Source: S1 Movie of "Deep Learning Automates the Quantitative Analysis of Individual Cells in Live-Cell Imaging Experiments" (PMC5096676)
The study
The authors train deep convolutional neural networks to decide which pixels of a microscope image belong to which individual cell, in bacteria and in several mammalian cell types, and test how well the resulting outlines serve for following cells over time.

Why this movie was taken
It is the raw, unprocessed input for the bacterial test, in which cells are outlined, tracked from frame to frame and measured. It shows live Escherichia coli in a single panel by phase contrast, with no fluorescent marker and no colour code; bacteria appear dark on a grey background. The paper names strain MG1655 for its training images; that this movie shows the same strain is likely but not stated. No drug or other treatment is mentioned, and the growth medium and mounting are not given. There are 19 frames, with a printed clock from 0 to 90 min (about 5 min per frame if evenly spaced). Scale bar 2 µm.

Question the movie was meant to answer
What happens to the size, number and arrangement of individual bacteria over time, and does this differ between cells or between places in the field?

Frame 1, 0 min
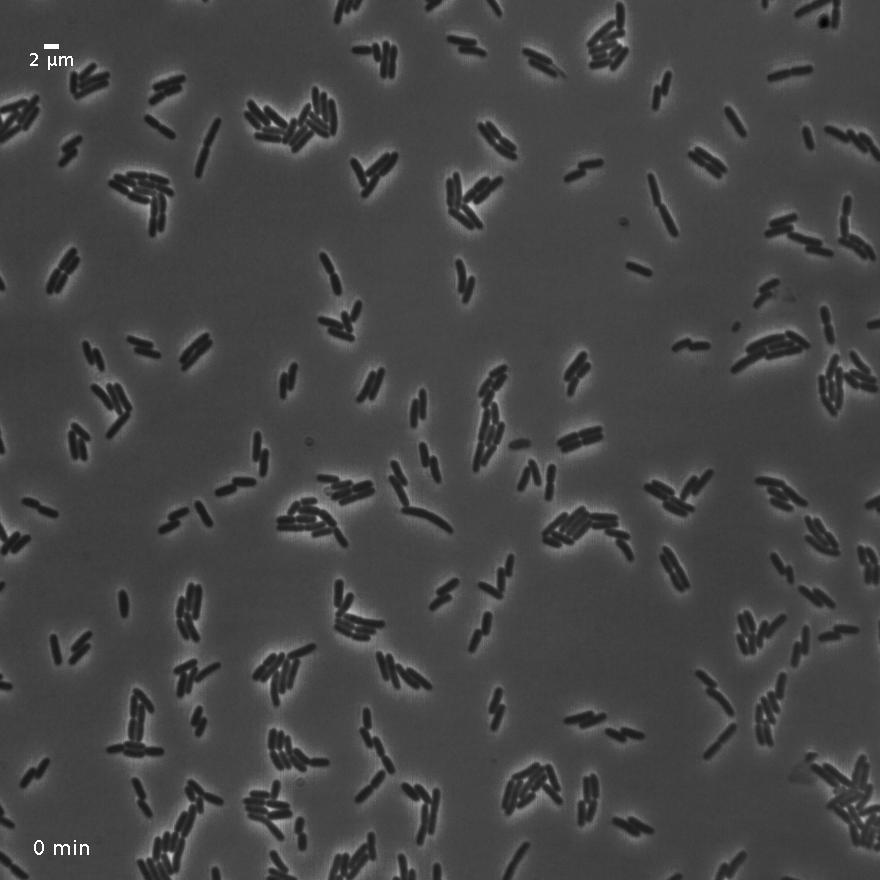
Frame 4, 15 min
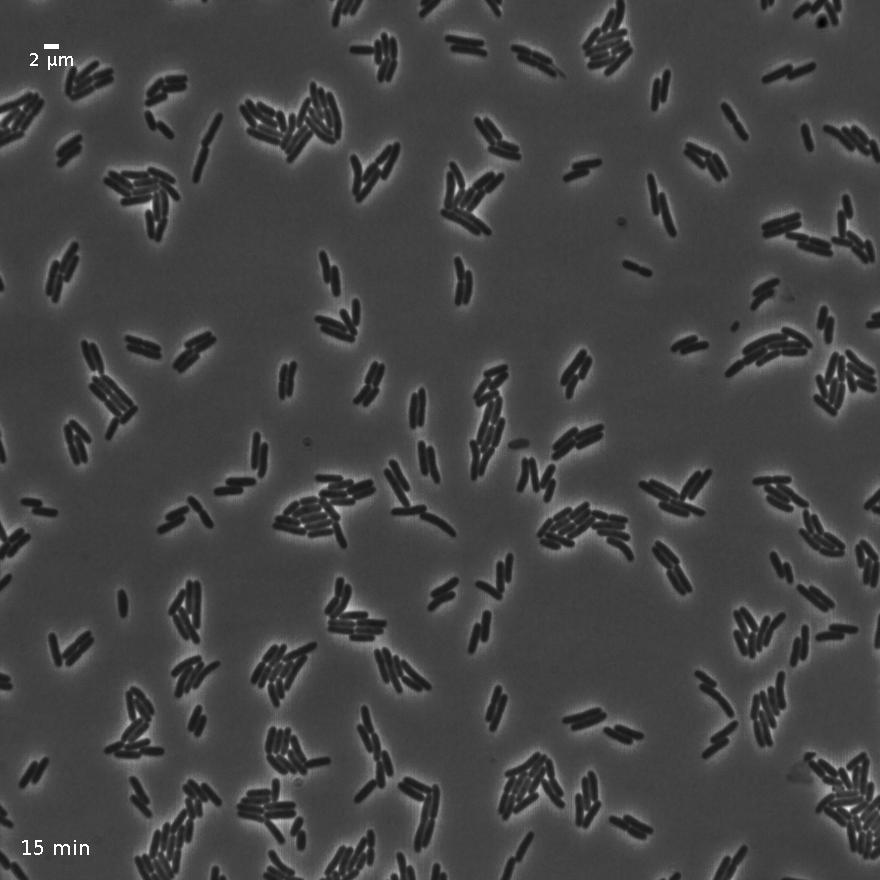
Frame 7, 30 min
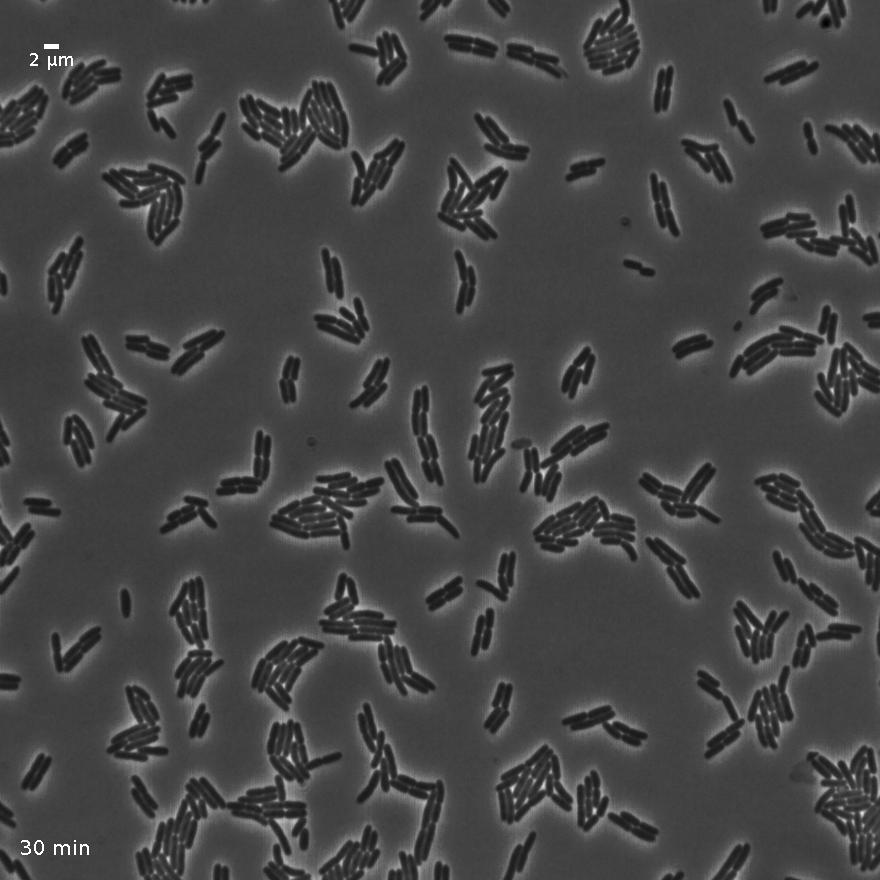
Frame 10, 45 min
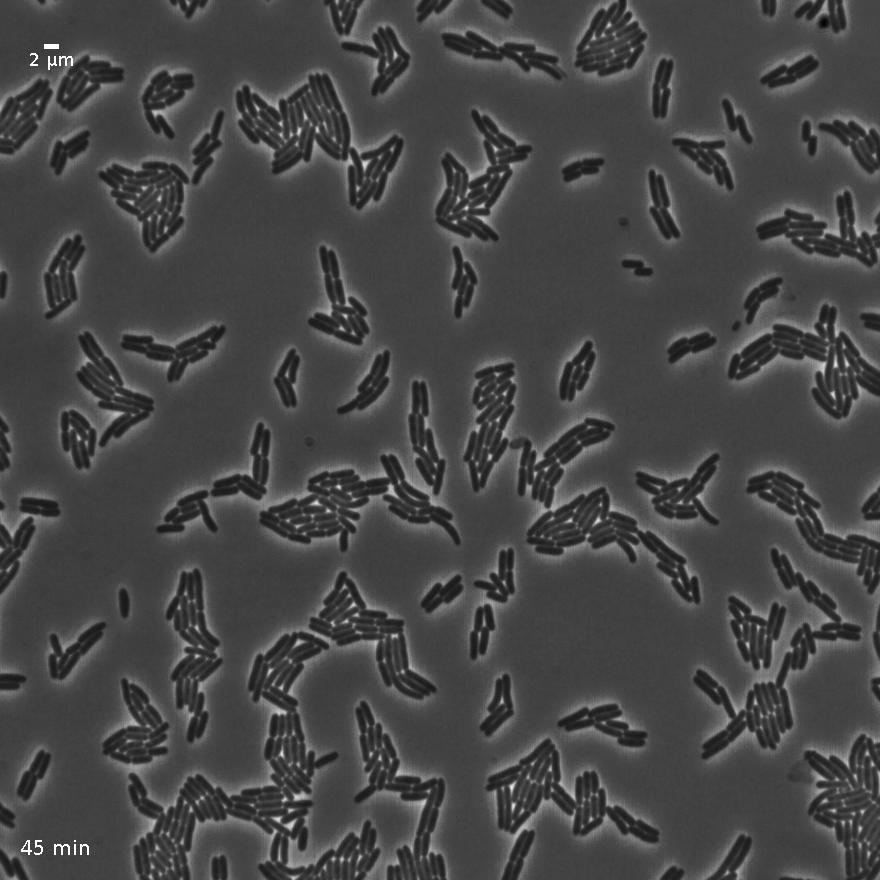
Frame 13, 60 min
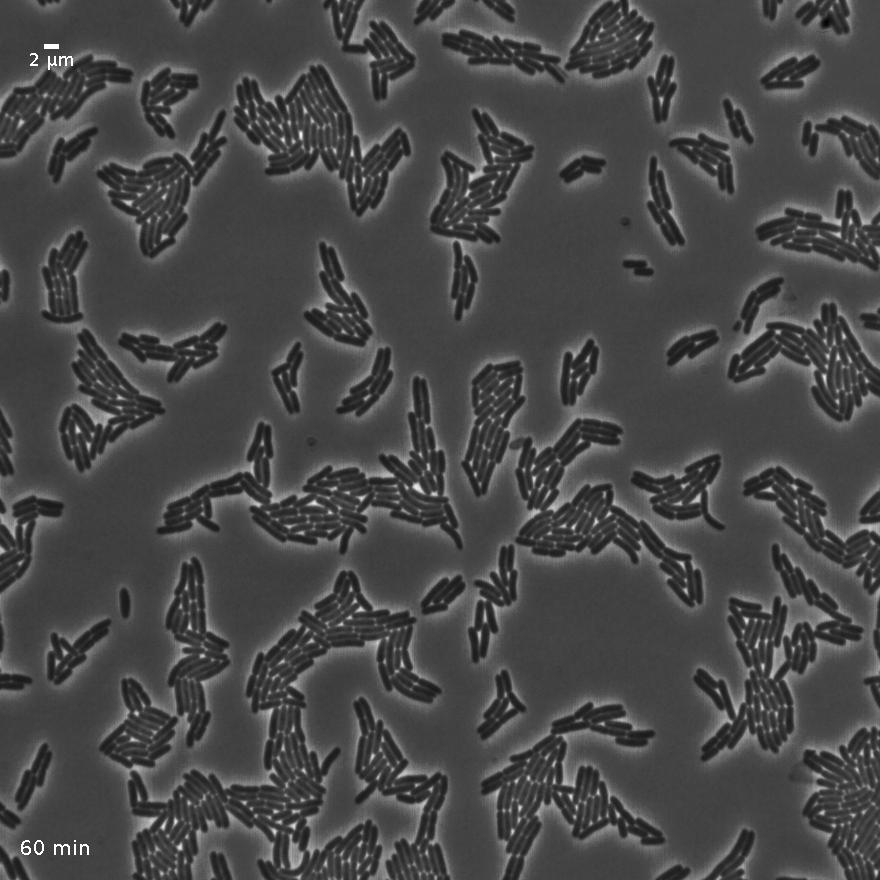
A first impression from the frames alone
Outer poles of isolated pairs stay almost fixed while sisters slide from end-to-end to full overlap. In at least two isolated pairs, the end-to-end span barely changes over the first 15 min and grows only slightly by 30 min. Meanwhile each cell lengthens clearly and the inner poles slide past each other. If elongation pushed freely, the outer poles should move apart. Near-constant span suggests the old outer poles are anchored, or that flank attraction pulls the cells into overlap. Stronger old-pole adhesion in E. coli is known from other work; pinning here is inference. The notes describe the sliding but not what the nearly constant span implies.

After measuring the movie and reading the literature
Sliding sister bacteria keep their outer ends still
In all 23 isolated pairs that could be followed, two sister E. coli sliding past each other grew almost entirely at their inner ends while their outer ends barely moved; sisters still joined end to end usually pushed their outer ends apart first.

What the film cannot test comes first: it has no adhesion mutant, altered surface or force readout, so the cause of the behaviour stays inferred, and there is no replicate film (S2 is this film's segmentation).

What is seen is clear. In isolated sister pairs of E. coli under an agarose pad, the outer ends hardly move while the cells slide alongside each other. In 22 of 23 pairs, span grew by less than half the mean elongation, and in 18 by less than 0.3. Cells lengthened by about a third in 10-15 minutes while span grew about 4%; each inner pole advanced about 6.3 px and each outer pole 0.6 px. Raw thresholding agrees: 5% longer, 40% larger at 15 min. By 30 min span had grown 19%, so the effect fades. Drift cannot cause it, and four free single cells show ordinary two-ended growth by the same method.

Even friction would raise span by one mean elongation; all 23 pairs fall below. A simple pull between flanks predicts sliding independent of growth, but each inner end follows its own cell's growth, with no detectable partner effect. A small pull remains possible: 5 of 23 spans did not grow, and one slow pair shortened from 32.6 to 30.4 px as it overlapped.

The poles are not rigidly pinned. Sisters seen dividing first push their old poles apart, passing 0.79 of growth outward. On near-parallel overlap the outer share fell in 12 of 14 low-crowding pairs, from a median 0.61 to 0.11. Without the angle limit it fell in only 30 of 42, and 9 stayed at half or more. Outer motion rises with the angle between sisters even after controlling crowding, overlap and time. Pair (737,122) shows both stages.

The leading cause, force-limited old-pole adhesion, is published for MG1655-derived cells under agarose, including sisters growing toward each other and repositioning (PMC5856753). Side-by-side sliding and its gel dependence are older (PMC2818839). The symmetric singles and the angle effect speak against adhesion alone and leave room for a mechanical account in which the pad is already lifted beside the partner; that lifting is not visible here.

The source paper measures segmentation and growth rates; nothing examined mentions poles or sliding.

Verdict: a well-measured observation largely explained by known work. What is left is its size in this film and its dependence on sister angle, found after looking. Adhesin mutants, isolated newborn cells and pads of different stiffness would decide the cause.

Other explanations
1. Sister-guided path of least resistance (about 28%): the pad is already lifted beside the partner's flank, so inner ends advance there easily while outer ends must open new gel-glass contact; no special pole adhesion is needed. For: singles symmetric; in overlapped pairs outer share rises with angle, +0.067 per 10 deg (0.027-0.108) after controlling crowding, overlap and time (234 intervals, 94 pairs); in frame-1 pairs span change rises as overlap nears completion (0.05, 0.24, 0.40). Against: among witnessed pairs with overlap 0.08-0.6 more overlap means less outer motion (-0.52); adhesion mutants reduce single-cell asymmetry elsewhere (PMC5856753). Gel lifting is not visible in this film.

2. Flank attraction or capillary pull (about 17%). For: span was flat or shrank in 5/23 pairs; lowest-overlap intervals shrink slightly (-0.12, 7 intervals); slow-growing pair (640,269) went from no overlap to 0.44 while span fell 32.6 to 30.4 px. Against: no growth-independent sliding or partner effect across 23 pairs, and only 2/46 poles retreat by more than 1 px. A small or growth-limited pull is not excluded.

3. Uniform friction with free sliding: predicts ratio 1; 23/23 lie below. Excluded as sole cause.

4. Drift, segmentation or rotation artefact: excluded; span is drift-free, raw thresholding agrees, median pair angle 4 deg.

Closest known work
NEAREST: PMC5856753 (opened; Nat Commun 2018). MG1655-derived E. coli between glass and agarose: adhesion stronger at the old pole (centre shift, laser ablation, force microscopy); sisters' old poles lie at opposite ends, the cells elongate toward each other, buckle and reposition. Same: geometry, asymmetry, proposed cause. Differs: LB, 34 C; no sister-pair span in the text read; its supplementary figures and movies were not seen and may show it.

PMC2818839 (opened; PLoS One 2010): daughters slide side by side on agar in 95% of first divisions (79/83), far less on hyaluronic acid gel or without Lpp; attributed to cell-substrate interaction. Same: sliding and four-cell array. Differs: categories scored; no pole tracking in passages read.

PMC4208374 (opened): friction, compression and buckling of microcolonies under agarose; no sister-pair pole tracking in passages read.

LEFT AS NEW: only the numbers for this film (span ratio 0.19, 23 pairs) and the angle dependence of outer-pole motion.

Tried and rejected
Own difference-of-Gaussians segmentation merged adjacent sisters; replaced by the S2 mask, cross-checked by raw thresholding. Pooling 1614 witnessed daughters gave the opposite sign (A = -0.30); mostly end-to-end or crowded sisters, separated by overlap and angle. The one fully asymmetric single (517,858; 0.0/8.5 px) lies near the mask border and was discarded. Rigid anchoring and uniform friction rejected. An event-aligned span test at strict crowding gave a weak drop (1.00 to 0.63, 8 pairs): near-parallel 0.05 (4 pairs), angled 1.02 (4 pairs). The larger paired test replaced it.

